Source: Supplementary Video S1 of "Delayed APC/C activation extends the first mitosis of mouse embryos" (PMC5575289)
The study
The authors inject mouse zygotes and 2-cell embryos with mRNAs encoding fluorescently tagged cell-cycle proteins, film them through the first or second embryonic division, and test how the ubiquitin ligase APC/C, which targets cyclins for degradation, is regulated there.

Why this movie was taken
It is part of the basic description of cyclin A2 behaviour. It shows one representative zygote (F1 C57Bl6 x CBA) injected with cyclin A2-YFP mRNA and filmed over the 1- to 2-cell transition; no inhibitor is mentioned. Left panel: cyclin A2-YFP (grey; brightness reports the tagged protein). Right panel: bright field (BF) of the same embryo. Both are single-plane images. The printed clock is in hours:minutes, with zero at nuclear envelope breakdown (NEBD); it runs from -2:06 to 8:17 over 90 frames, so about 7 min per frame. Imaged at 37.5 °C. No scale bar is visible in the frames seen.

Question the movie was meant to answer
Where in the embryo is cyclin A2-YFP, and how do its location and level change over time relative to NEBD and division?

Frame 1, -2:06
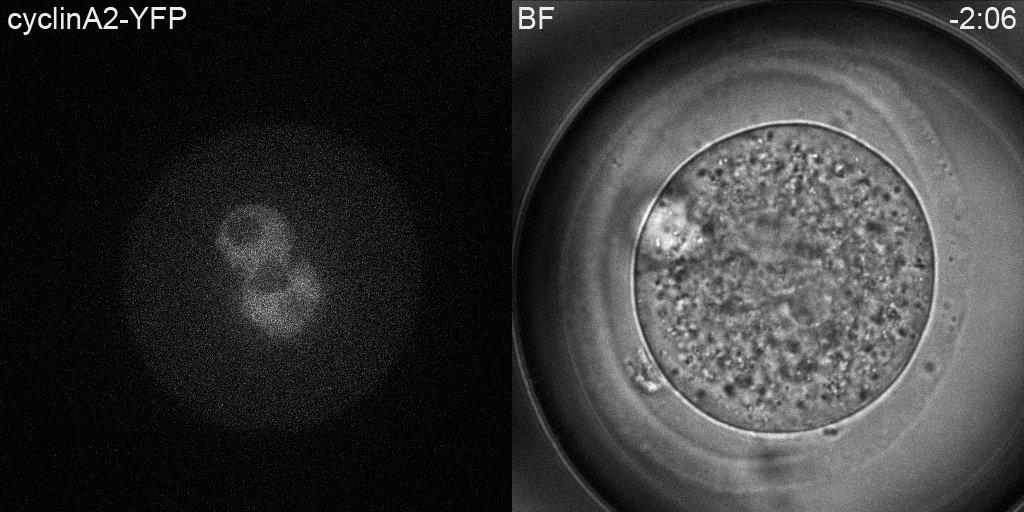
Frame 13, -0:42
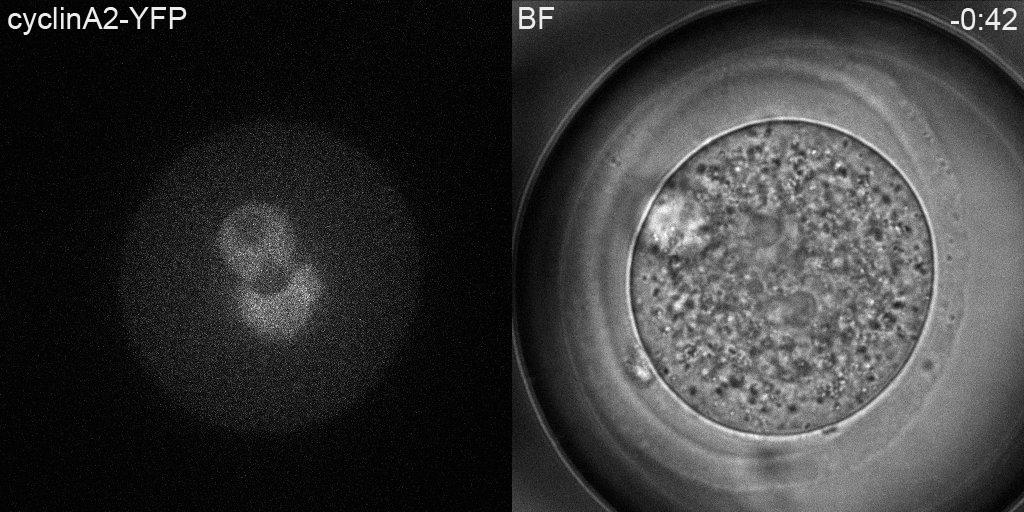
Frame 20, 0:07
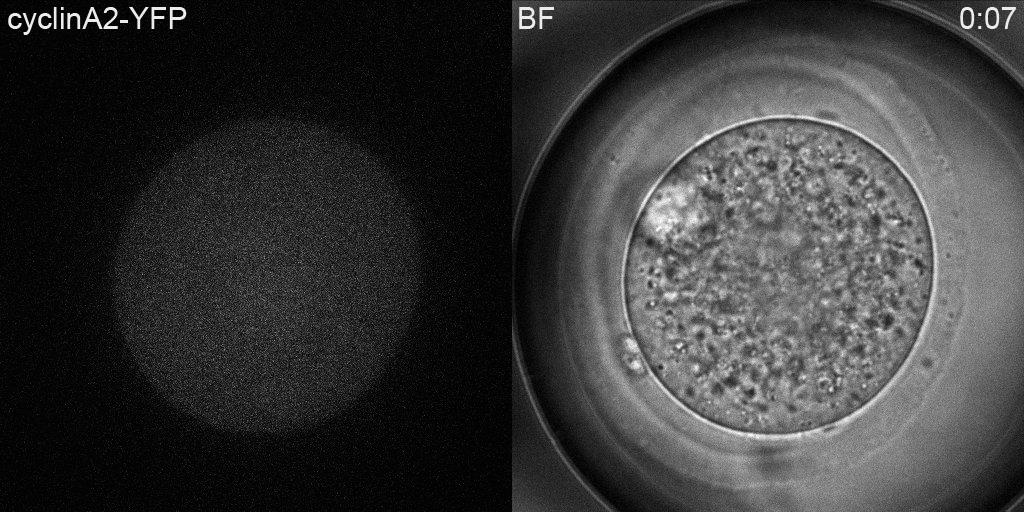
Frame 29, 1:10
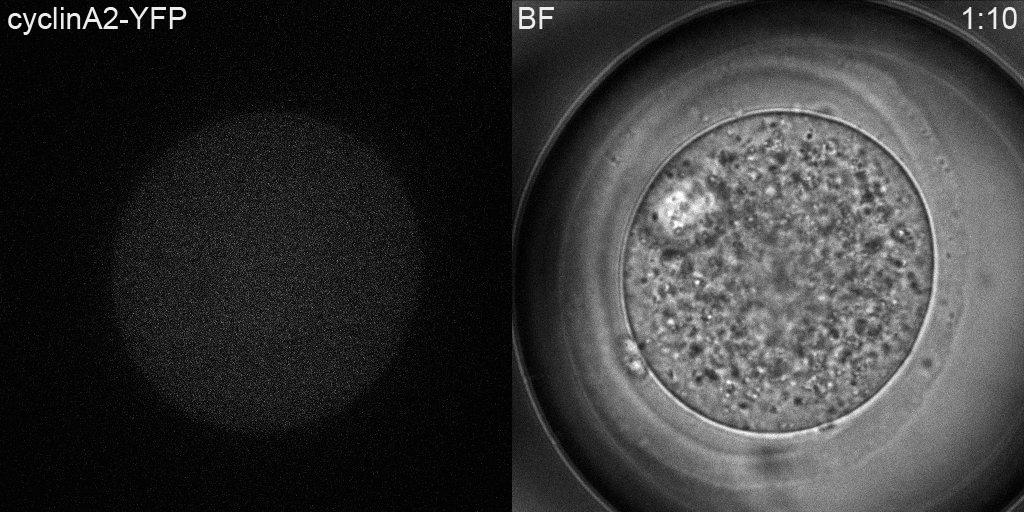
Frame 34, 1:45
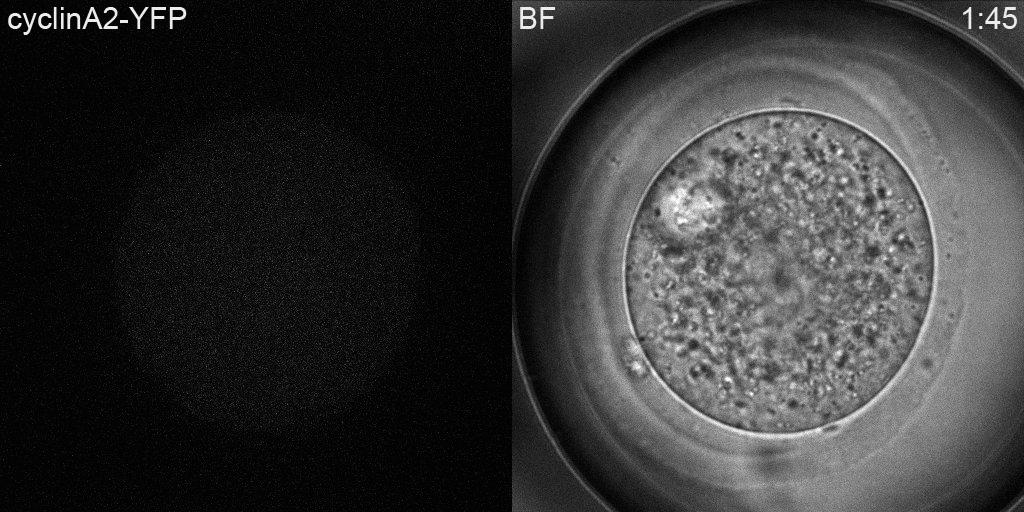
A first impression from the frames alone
One pronucleus releases cyclin A2 before its neighbour, while its outline still persists. Seen: the pronucleus nearer the polar-body-like material dims first (about -0:35 to -0:28), the other only after -0:21. At -0:07 both keep outlines, but the second still holds visibly more cyclin A2-YFP and the cyclin-poor gaps have filled in. Known: cyclin A2 can shuttle, and pore disassembly precedes membrane rupture. Inference: two nuclei in one cytoplasm see nearly the same cytoplasmic kinases, so staggered loss implies a nucleus-autonomous trigger, through earlier pore leakage, earlier export, or local CDK1 activation. The early one looks slightly smaller and lies nearer the polar body, so it may be maternal, but that assignment is weak.

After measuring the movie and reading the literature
One pronucleus starts losing cyclin A2 slightly earlier
In the one mouse zygote filmed, the pronucleus nearer the polar-body-like material began losing a tagged cyclin about one film frame before its neighbour, and then both emptied almost together, much like the short lag already reported between the two pronuclei of cow zygotes.

What this movie cannot test comes first: it has one zygote, one optical plane, no import reporter, no envelope marker and no parental mark. Whether nuclei have their own trigger is therefore undecided. What can be checked is the order in which two pronuclei lose cyclin A2-YFP.

In this 1 of 1 zygote the order is visible. The upper pronucleus, nearer the polar-body-like material, dims first. By -0:21 it has lost about 14% of its excess over cytoplasm and the lower about 2%. The lead at the 80% level is 8 minutes, about one frame, and upper patches cross before lower ones in 16 of 16 pairs. Patches in one nucleus are not independent, so this shows the lag is nucleus-wide, not that it recurs between embryos.

Several measurements weaken it. The lead is about 2 minutes at half-loss and does not survive doubled noise there. No single time step separates the two loss rates, and the mask intensity ratio was already sliding from frame 7, before clear loss. Bright-field texture changes sooner over the lower pronucleus, the opposite order. Upper texture, radius and edge stay steady during its early fall, which argues against gross focus drift, but not against every tilt. The claim that cyclin-poor gaps fill in by -0:07 fails.

The simplest reading is one shared mitotic signal acting on two nuclei with slightly different thresholds or transport. Cytoplasmic signal rises while the in-plane total holds, so cyclin is moving out rather than being destroyed. Leak, export and reduced import cannot be told apart. Both nuclei empty between frames 18 and 19, so a fully autonomous trigger is not needed.

The companion movie follows cyclin B1 at 15-minute intervals and cannot show such a lag.

The source paper states only release during NEBD and measures summed whole embryos. Figure 1a prints the -0:07 frame with the upper pronucleus dimmer and does not remark on it. Figures 2, 3 and 4 were opened and give no comparison between pronuclei over time; nor does the supplement text.

The nearest paper opened is on cow zygotes: 19 of 21 live embryos had asynchronous pronuclear breakdown, delayed 2.5-7.5 minutes, and its authors already inferred independent progression in a shared cytoplasm. What is left is a single mouse example, seen through early cyclin A2 loss, that would need many zygotes in 3D before it meant more.

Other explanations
1. Focus drift, rotation or an optical-path change, about 0.25. For: single plane; the mask ratio slides from frame 7; the upper nucleolar void shifts over frames 9-16; in-plane egg diameter grows from 293 to 320 px. Against: upper bright-field texture is stable (step correlation 0.87-0.89 for steps 12-13 to 15-16) while its cyclin falls; upper radius and edge hold to frame 16; the drop runs into NEBD.
2. Dilution by swelling, under 0.05: radius does not rise until frames 17-18.
3. Bleaching or degradation, under 0.05: cytoplasm rises and total holds.
4. Earlier net export (or lower import) in one nucleus rather than leak: cannot be separated; perhaps a third of the best reading. Cyclin A2 shuttles in somatic cells.
5. A fully nucleus-autonomous trigger, under 0.1: both collapse within one frame interval and rates converge, though with wide errors; differing thresholds to one signal suffice.

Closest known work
Nearest: PMC8563290 (opened), bovine zygotes. Same: asynchronous NEBD of two pronuclei in one cytoplasm, 19 of 21 live embryos, delay 2.5-7.5 min, and the same inference of independent progression. Differs: cow, microtubule and H2B markers, no cyclin. Left as new: one mouse zygote with a one-frame offset in early cyclin A2 loss.
PMC10488725 (opened): C. elegans spd-3 mutant, paternal lamina lost before maternal, linked to PLK-1; not seen in its controls.
PMC10355831 (opened): stepwise pore disassembly in the worm zygote; no cyclin comparison in passages read.
PMC7812317 (opened): cyclin A2 shuttles and appears in somatic cytoplasm about 4 h before mitosis; not a two-nucleus test.
PMC7864974 (opened): mouse pronuclear migration; no lag in passages read.
PMC11549291 (opened): CHK1, actin and pronuclear breakdown; no lag in passages read.
PMC5575289: source paper.

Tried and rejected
A first upper disc overlapped the moving nucleolus and exaggerated the lead; replaced by masks and nucleoplasm discs. A bright-field focus test showed no abrupt change over the upper nucleus during its early fall, but showed earlier change over the lower one. Per-step rate bootstrap did not separate the nuclei. Cytoplasm rings showed no local plume. S2 too coarse. Other searches gave no closer mouse result. A check was only a file check.

